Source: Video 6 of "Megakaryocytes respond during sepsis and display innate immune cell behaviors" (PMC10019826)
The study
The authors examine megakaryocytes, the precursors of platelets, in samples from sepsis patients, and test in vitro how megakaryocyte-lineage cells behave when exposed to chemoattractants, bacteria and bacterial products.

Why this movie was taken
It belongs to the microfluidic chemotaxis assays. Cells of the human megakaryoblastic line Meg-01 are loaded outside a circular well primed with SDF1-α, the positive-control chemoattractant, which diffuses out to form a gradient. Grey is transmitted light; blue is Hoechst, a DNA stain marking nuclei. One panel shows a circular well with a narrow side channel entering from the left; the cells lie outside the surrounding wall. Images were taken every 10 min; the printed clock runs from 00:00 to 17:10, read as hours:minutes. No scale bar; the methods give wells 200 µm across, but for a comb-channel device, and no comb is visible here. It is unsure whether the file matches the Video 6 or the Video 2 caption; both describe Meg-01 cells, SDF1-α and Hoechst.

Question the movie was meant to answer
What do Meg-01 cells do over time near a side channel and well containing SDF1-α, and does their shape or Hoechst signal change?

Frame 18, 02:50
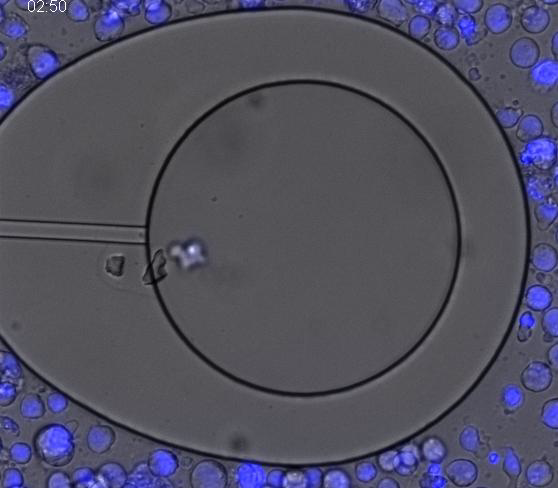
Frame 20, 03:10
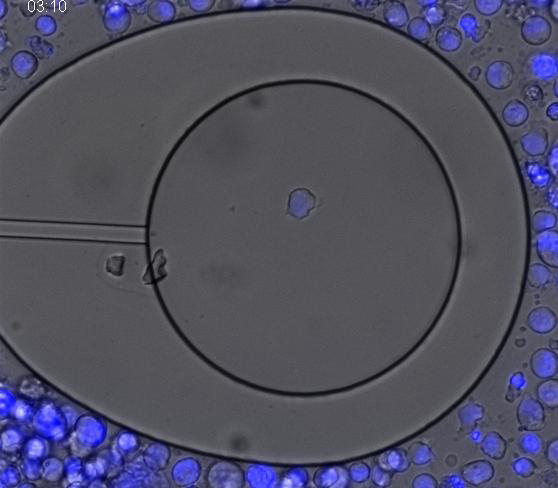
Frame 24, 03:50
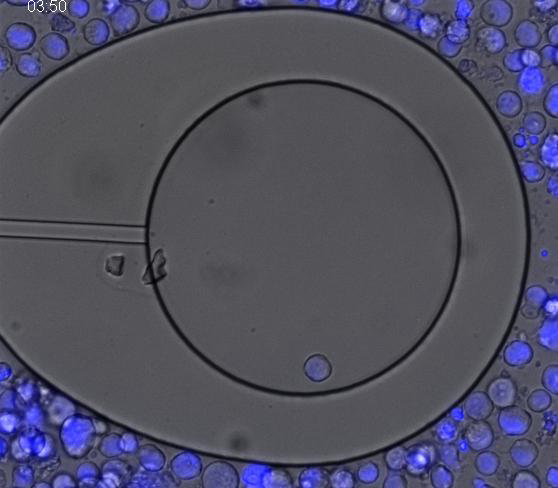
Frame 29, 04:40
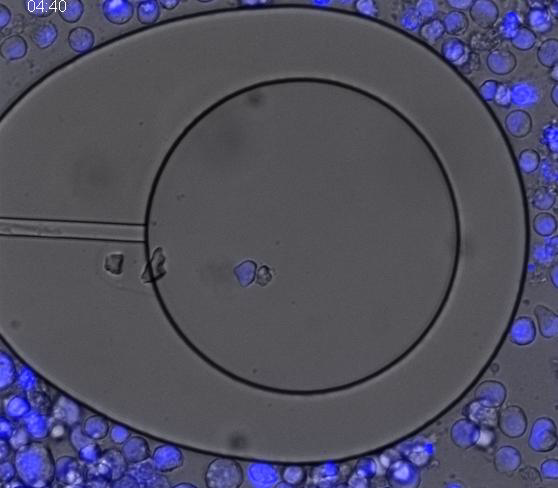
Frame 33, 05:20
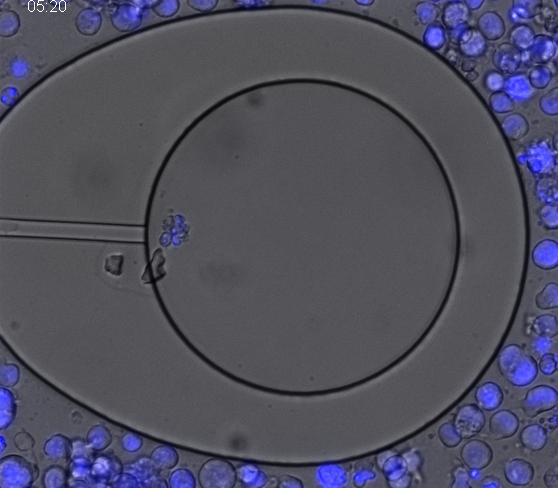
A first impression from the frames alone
Cell separates a lobed, DNA-free cytoplasmic mass from a smooth nuclear part before the nucleus breaks up. Seen: at 04:20 pale projections surround the cell; by 04:30–04:50 a lobed Hoechst-free mass sits behind a smooth nuclear part, and the pair keeps moving. Only from about 05:00 does Hoechst divide among lobes. Inference: cytoplasm was moved to one side while the nucleus was still compact, so polarised cytoplasmic shedding may come before nuclear fragmentation. This could be a failed or stuck rear, an early apoptotic step, or budding of platelet-like cytoplasm that then ends in apoptosis. The order and the polarity are unusual for blebbing that starts all round the cell.

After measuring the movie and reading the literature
Dying cell's cytoplasm goes lumpy before its nucleus
A platelet-precursor-like cell in a chemoattractant well formed a lumpy, DNA-poor mass on one side while its nucleus was still whole, kept moving for about half an hour, and then broke up with its nucleus; two other cells also fragmented DNA-poor material first, but not at the rear alone.

What counts against a wider claim comes first. No caspase, annexin V, CD41 or membrane label exists in these files, so cause is untested. The rear position of the pale mass, tested in two other cells, did not hold: in file Video_5 the mass lies in front of or beside the nuclear part (mass placed by eye), and in file Video_4 brightfield texture rises ahead of the nucleus no later than behind it.

What is seen is sound for one cell. A Meg-01 cell entered the well at 01:50 and moved about it for over two hours. At 04:20 it paused with projections all round. From 04:30 to 05:00 it was two joined parts: a smooth Hoechst-positive body and a lobed mass with about 9-16% of the nuclear signal. The pale-side offset was 15-17.5 px, against 2.4-9.8 px before. The pair covered 24-79 px per 10 min with the mass behind in 4 of 4 steps. A Hoechst-positive lobe appeared at 05:00, the nuclear signal was divided by 05:10, and movement nearly stopped. Total Hoechst, flat to frame 29, then rose.

The claim I keep is narrow: in 3 of 3 break-ups I could trace, in three files, Hoechst-poor material fragmented while the main nucleus was whole. Even this has exceptions in detail: a small Hoechst-positive piece appears early in file Video_4, and the lobed part in file Video_5 is above background in frames 79 and 81. Later break-up of the main nucleus was seen in 1 of 3, rear-only placement in 1 of 3. Files Video_1 and Video_3 gave no clear break-up to test; file Video_2 begins too late.

The best explanation is ordinary apoptosis: blebbing of cytoplasm, then in this cell nuclear break-up. All-round projections came first, so the first reader's contrast with all-round blebbing is weak. 'Shedding' is also too strong, because the mass was not seen to be released before the nucleus fragmented.

The source caption already calls this cell apoptotic, with some Hoechst-positive particles; Figures 3, 5 and 6 do not show the sequence. The nearest paper opened, PMC4490561, shows DNA-free fragments leaving apoptotic monocytes, and PMC8508646 reviews actomyosin-driven blebbing and nuclear break-up. What remains new is a time order in a motile Meg-01 cell, and a rear position seen once.

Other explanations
1. Platelet-like budding of living cytoplasm, then death (about 10%). For: nucleus compact and total Hoechst unchanged at frames 28-29; cell still moving; nuclei in files Video_4 and Video_5 stay whole. Against: no proplatelet shafts, mass not seen released before nuclear break-up in the main movie, death within about 30 min. Untested: CD41, viability.
2. Stuck or failed retraction of the rear (about 7%). For: mass behind in 4 of 4 steps. Against: it travels with the cell, is itself lobed, follows all-round projections; the mass is in front or to the side in file Video_5.
3. Second cell or debris picked up (about 4%). For: 10 min gaps; outline area at frame 28 is 16% above frame 27. Against: no second cell in the well in frames 20-27; the mass joins the break-up.
4. Focus, compression or display artefact (about 1%). Against: four consecutive sharp frames in which brightfield and Hoechst agree; the truly blurred frames 17-19 look different.

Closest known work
Nearest, opened by search terms: PMC4490561. Apoptotic THP-1 monocytes shed bodies from beaded protrusions that exclude nuclear DNA, which stays in the cell body; T cells bleb first and separate into bodies later. Same: DNA-free or DNA-poor fragments from a body that keeps its DNA. Differs: UV-treated monocytes, thin strings, no migration; in the main movie the nucleus later breaks up as well.
PMC8508646 (review, opened by search terms): actomyosin drives apoptotic blebbing, nuclear disintegration and relocation of DNA into bodies. Same: blebbing, nuclear break-up, DNA in bodies. Differs: no migrating cell or polarity.
PMC10019826 (source): this same cell reported as apoptotic with Hoechst-positive particles; the sequence is not described.
Not opened, abstracts only: PMC4397066 (actin inhibition, apoptosis and proplatelets), PMC10728061 (Meg-01 platelet-like particles).
Left as new: only the time order in a motile Meg-01 cell, and the rear position in one cell.

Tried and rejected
Rear-first fragmentation as a general pattern: rejected after a check (file Video_5 mass in front or to the side; file Video_4 texture rises at both ends). In file Video_4 a small Hoechst-positive piece also appears ahead of the nucleus from about frame 25-26, early in the break-up, so 'no DNA moves until later' fails there in the strict sense. Bulk flow as cause of the main cell's movement: unlikely, given slow drift of the later cloud, but that cloud may be settled or stuck, so this is not a full control. Simple brightfield thresholding failed in several frames and was replaced. 'DNA-free' softened to Hoechst-poor. One file Video_5 reading, frame 79, put the lobed part at 68.5 against background 57.4 (sd 2.6), so it was not Hoechst-free in every frame; frame 81 likewise (66.7 against 57.9). Crowd cells at frames 49-64 could not be traced to single cells and are not counted. The zero background spread in a check is due to compression and is not used as noise.

